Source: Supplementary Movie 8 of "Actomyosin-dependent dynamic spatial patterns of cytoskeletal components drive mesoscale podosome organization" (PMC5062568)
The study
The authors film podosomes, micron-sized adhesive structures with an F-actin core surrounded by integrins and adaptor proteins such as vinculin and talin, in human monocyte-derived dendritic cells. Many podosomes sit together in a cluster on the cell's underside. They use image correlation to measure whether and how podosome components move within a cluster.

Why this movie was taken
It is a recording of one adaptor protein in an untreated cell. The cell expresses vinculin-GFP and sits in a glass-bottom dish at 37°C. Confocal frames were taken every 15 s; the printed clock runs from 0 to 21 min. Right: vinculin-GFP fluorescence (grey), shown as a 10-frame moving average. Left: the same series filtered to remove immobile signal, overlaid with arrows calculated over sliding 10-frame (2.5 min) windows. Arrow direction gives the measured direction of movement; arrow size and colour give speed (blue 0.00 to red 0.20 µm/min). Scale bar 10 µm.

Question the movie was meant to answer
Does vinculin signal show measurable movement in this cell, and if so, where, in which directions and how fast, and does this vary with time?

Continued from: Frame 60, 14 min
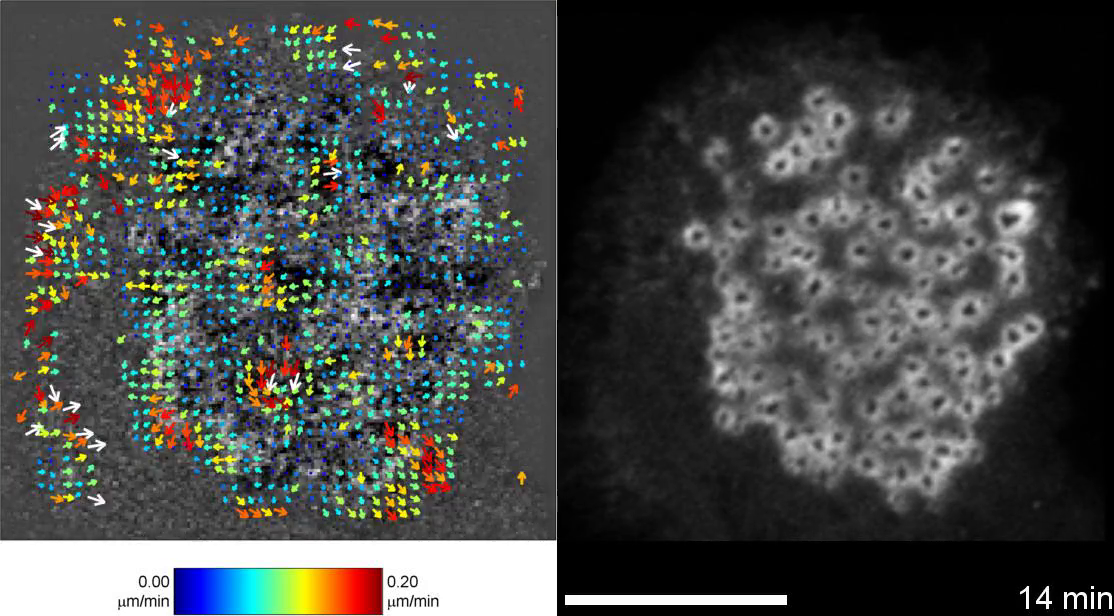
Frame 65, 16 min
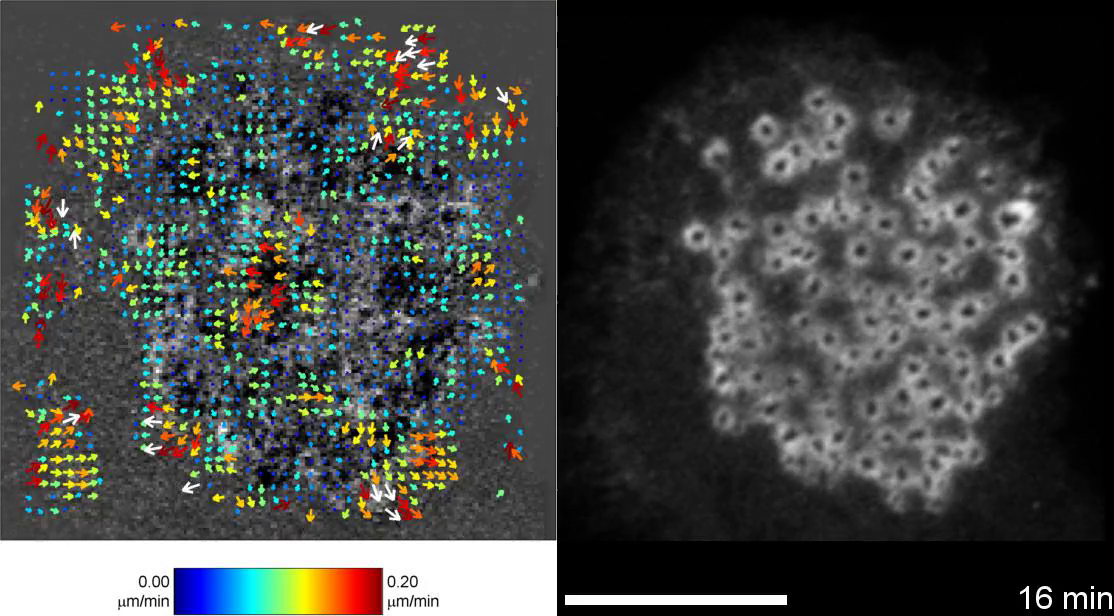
The cluster hands its strongest vinculin movement from the lower interior back to the centre, while its lower-right border grows outward. The lower-interior downward stream shrinks over about 45 s and disappears, leaving modest sideways flow. Meanwhile a small central patch grows into a leftward-then-downward stream reaching about 0.2 µm/min or more, still fast at the end. It lies largely across and beside a podosome-poor gap, in roughly the region where vinculin streamed upward at 12–13 min. The same links between podosomes therefore seem able to pull vinculin different ways, as expected if local, probably myosin-driven tension is rebalanced.

The lower-right stream turns from downward to sideways but still points outward. Beneath it the partial ring closes around a dark core, and below it vinculin pushes the border out by roughly 0.4 µm in little over a minute, so adhesion assembly probably accounts for much of this stream. Outward movement at the lower-left corner peaks above 0.2 µm/min and then contracts to a smaller patch, while the mid-left band slows.

Inward margin flow slows to roughly 0.1–0.15 µm/min over much of the upper left. Inward vectors also align in the dim lower-left margin, possibly retrograde flow. One faded upper-left border ring brightens again as a crescent. The nascent upper-interior podosome persists.

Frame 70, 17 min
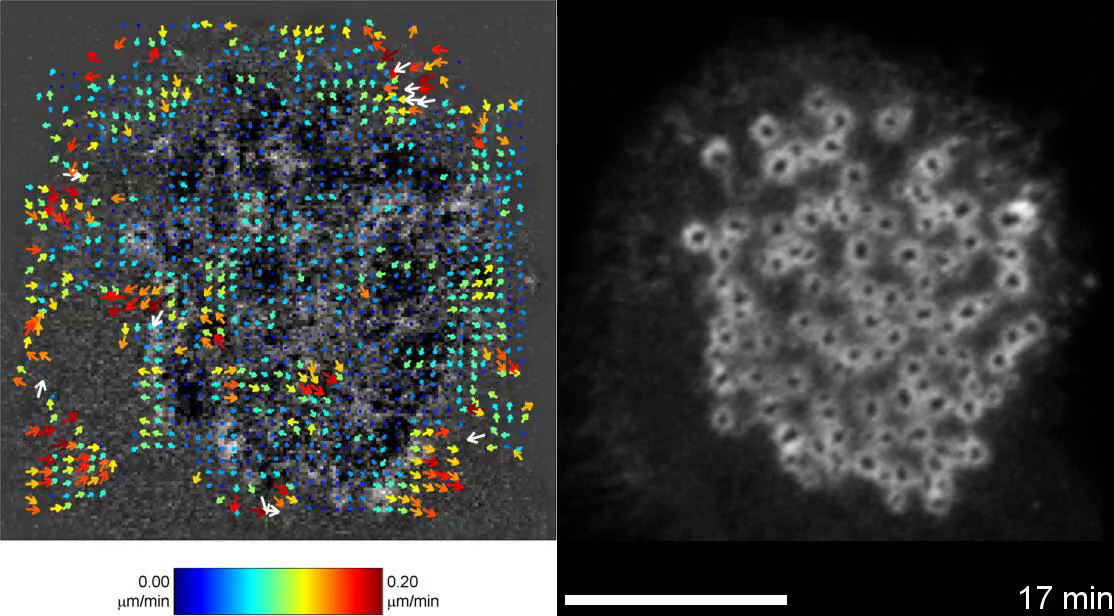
The cluster relaxes its central vinculin stream while it completes new podosomes along its lower-right border. The central stream swings mostly leftward and stays near or above 0.2 µm/min for about 45 s, then collapses to below roughly 0.1, leaving a smaller fast patch farther left. About 2–3 µm away, vinculin streams toward the opposite side, and its leading part quickens from about 0.13 to 0.2 µm/min or more. These opposing movements past largely stationary rings again fit local, probably myosin-driven tugging rather than cell drift.

The lower-right stream still points outward, and its podosome now has a full ring and a clear dark core; below it another ring with a dark core emerges at the cluster's edge. Recruitment to these probably explains much of that stream. Outward flow spreads along the lower-left flank before easing to about 0.1 µm/min, and a fast outward patch emerges farther up that flank, near weak margin signal, where the border does not advance. Inward flow in the upper-left margin falls mostly below 0.1 µm/min, with a brief surge lower down the left margin, so any retrograde actin flow is uneven.

In the upper right of the cluster, one ring sharpens while neighbours dim, so adhesion turnover may shape vectors there.

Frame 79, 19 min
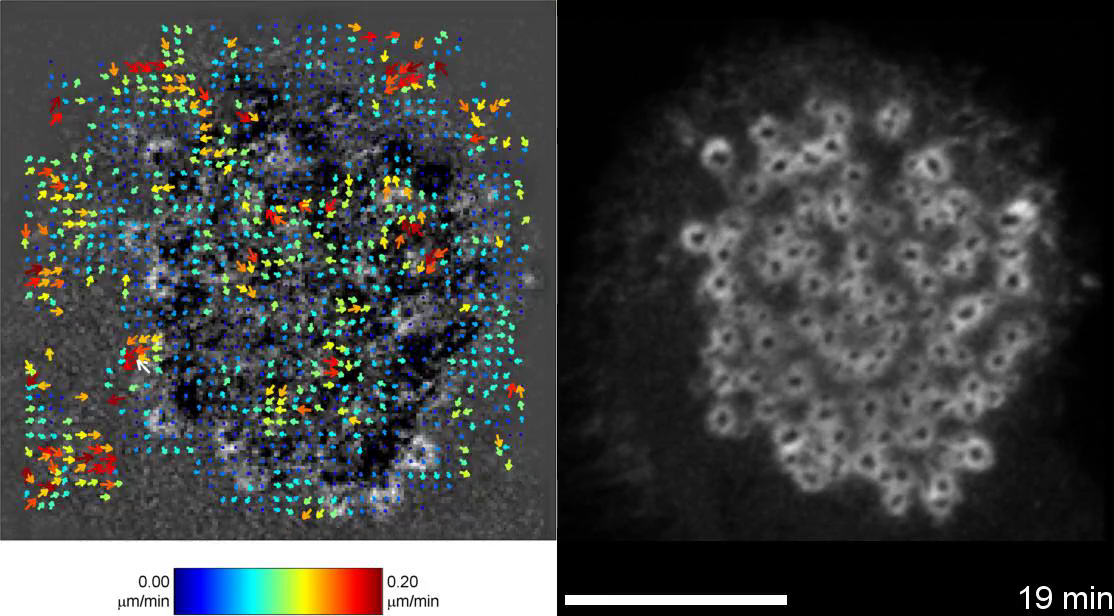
The cluster shifts its vinculin movement into the upper interior while the lower-interior stream and outward flank flow die down. The lower stream swings downward and stays near 0.2 µm/min for over a minute, then breaks into smaller patches that disagree in direction. Its turning suggests a shifting pull, probably myosin-driven. Just above it, several podosomes form a circle around a podosome-free patch that is losing vinculin; each still has its own dark core, so they are not merging, but this local loss may contribute to the vectors.

Outward flow at the lower right subsides as the new podosome there sharpens, which fits recruitment as its main source. At the left flank outward flow fades, then returns farther down.

Higher up, a leftward stream briefly approaches 0.17 µm/min before fragmenting, while upper-right vectors reach about 0.2 and end mixed in direction. These cross or border rings, and one nearby ring brightens. A faint ring with a dark centre appears in the upper-left gap, about half a micrometre from where a border ring had faded, so a podosome is probably being rebuilt nearby. Vinculin had just moved leftward there at about 0.1 µm/min; recruitment could explain some of that movement.

Inward flow in the upper-left margin picks up again, mostly 0.12–0.2 µm/min, consistent with intermittent retrograde actin flow.

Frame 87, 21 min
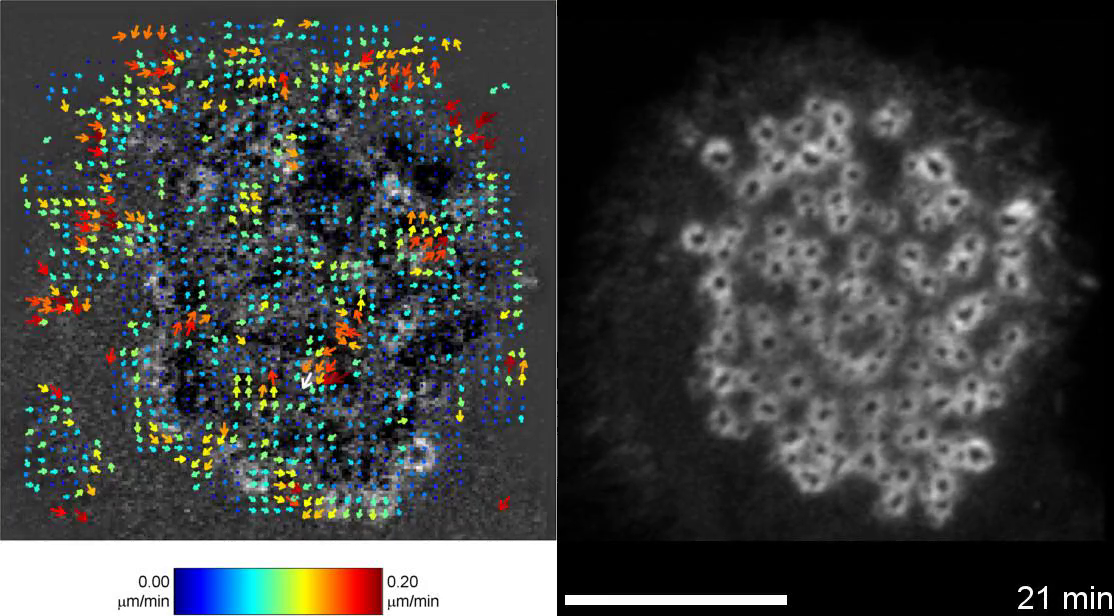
The cluster ends the recording still shuttling vinculin in short-lived local streams. In the upper interior, leftward and opposite-directed streams run only about 2 µm apart, reaching roughly 0.15–0.2 µm/min before fading within about a minute, as the balance of local tension between linked podosomes probably shifts. Near the centre, a modest leftward patch then speeds up and splits into upward and downward-left branches near 0.2 µm/min. These follow one side of the circle of podosomes, whose middle keeps losing vinculin so that it now reads as a loop about 2.5 µm across; loss there may drive much of this movement.

The podosome rebuilt in the upper-left gap brightens around its dark core with only slow vectors beside it, suggesting recruitment from the cytosol. Inward movement along the upper-left margin becomes a nearly continuous band turning with the cell edge, the most recurrent flow here and probably retrograde actin flow.

Vinculin signal therefore does move measurably, but inside the cluster its direction and speed change within minutes. Podosomes that persist stay within about 0.3 µm of where they began, yet only about a third could be followed from start to end, and new ones have carried the lower border outward by more than 1 µm.

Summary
This dendritic cell grips the glass with a cluster of several dozen podosomes. Vinculin-GFP marks the adhesive ring around each unlabelled actin core. Podosomes that persisted stayed within about 0.3 µm of their starting places, but only about a third could be followed for all 21 min. Inside the cluster, vinculin signal moved in local streams a few micrometres long that usually rose, turned and faded within one to three minutes, while nearby cores moved only about 0.04 µm/min. Opposing streams ran about 2 µm apart near 7 min; a central stream ran upward at 12–13 min, then leftward and downward in roughly the same region by 16 min. Along the lower flanks, outward vectors mostly accompanied assembly of new adhesions, which carried the lower border outward by 1.4–1.8 µm. A podosome formed at the left flank near 8 min and persisted to the end. In the thin upper-left margin, vinculin repeatedly moved toward the cluster, probably with retrograde actin flow. Shifting myosin tension on actin could explain the interior streams, but only indirectly, since myosin IIA lies on dorsal filaments and vinculin on ventral ones [PMC6858452]. Neither actin nor myosin was labelled.

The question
The movie answers this partly. It clearly shows measurable, local and variable movement of vinculin signal. Interior streams typically reached 0.1–0.2 µm/min, sometimes more, beside nearly still regions, with no lasting cluster-wide direction. The 7 min frame shows opposing neighbours, 11 min the fast leftward stream and the outward flank, 16 min the redirected central stream, and 21 min the diverging central branches. Inward upper-left margin flow was the most recurrent direction. The movie cannot show whether molecules travel or binding sites light up in sequence. Waves of podosome oscillation are known in dendritic cells [PMC10202956], and in the study's photoswitching recording labelled vinculin spreads through the cluster within tens of seconds, too fast for streams to be the same molecules carried along. Overlapping 2.5-min windows blur timing, weak margin signal makes some vectors unreliable, and speeds above 0.20 exceed the scale. This is one cell.

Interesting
First, the cluster shifted its lower border by adding podosomes outside and losing older ones inside and near the top, while surviving podosomes showed no net drift. At the lower-left corner and lower-right flank, rings formed where outward vectors had run at 0.1–0.2 µm/min. I am confident of the advance, less so that assembly explains all those vectors. Imaging actin cores alongside would show whether vinculin arrives before or after the core.

Second, podosomes near the centre stood in a circle by 16 min, and the patch they enclosed lost about 40% of its vinculin signal by 21 min, leaving a loop about 2.5 µm across. Dark cores remained around it, so fusion is unlikely. Why vinculin left that patch is unknown; labelled F-actin and integrin would help. Likewise, a right-edge ring grew a very bright outer wall after 11 min but kept its dark core to the end, so it became lopsided rather than losing its core.

Third, faint vinculin features can be followed moving inward in the upper-left margin, independently of the arrows, and more weakly in the lower-left margin. This flow may feed actin and vinculin toward the cluster. Confidence is moderate. Actin speckle imaging, photoactivated vinculin and myosin or Arp2/3 inhibition would test it.

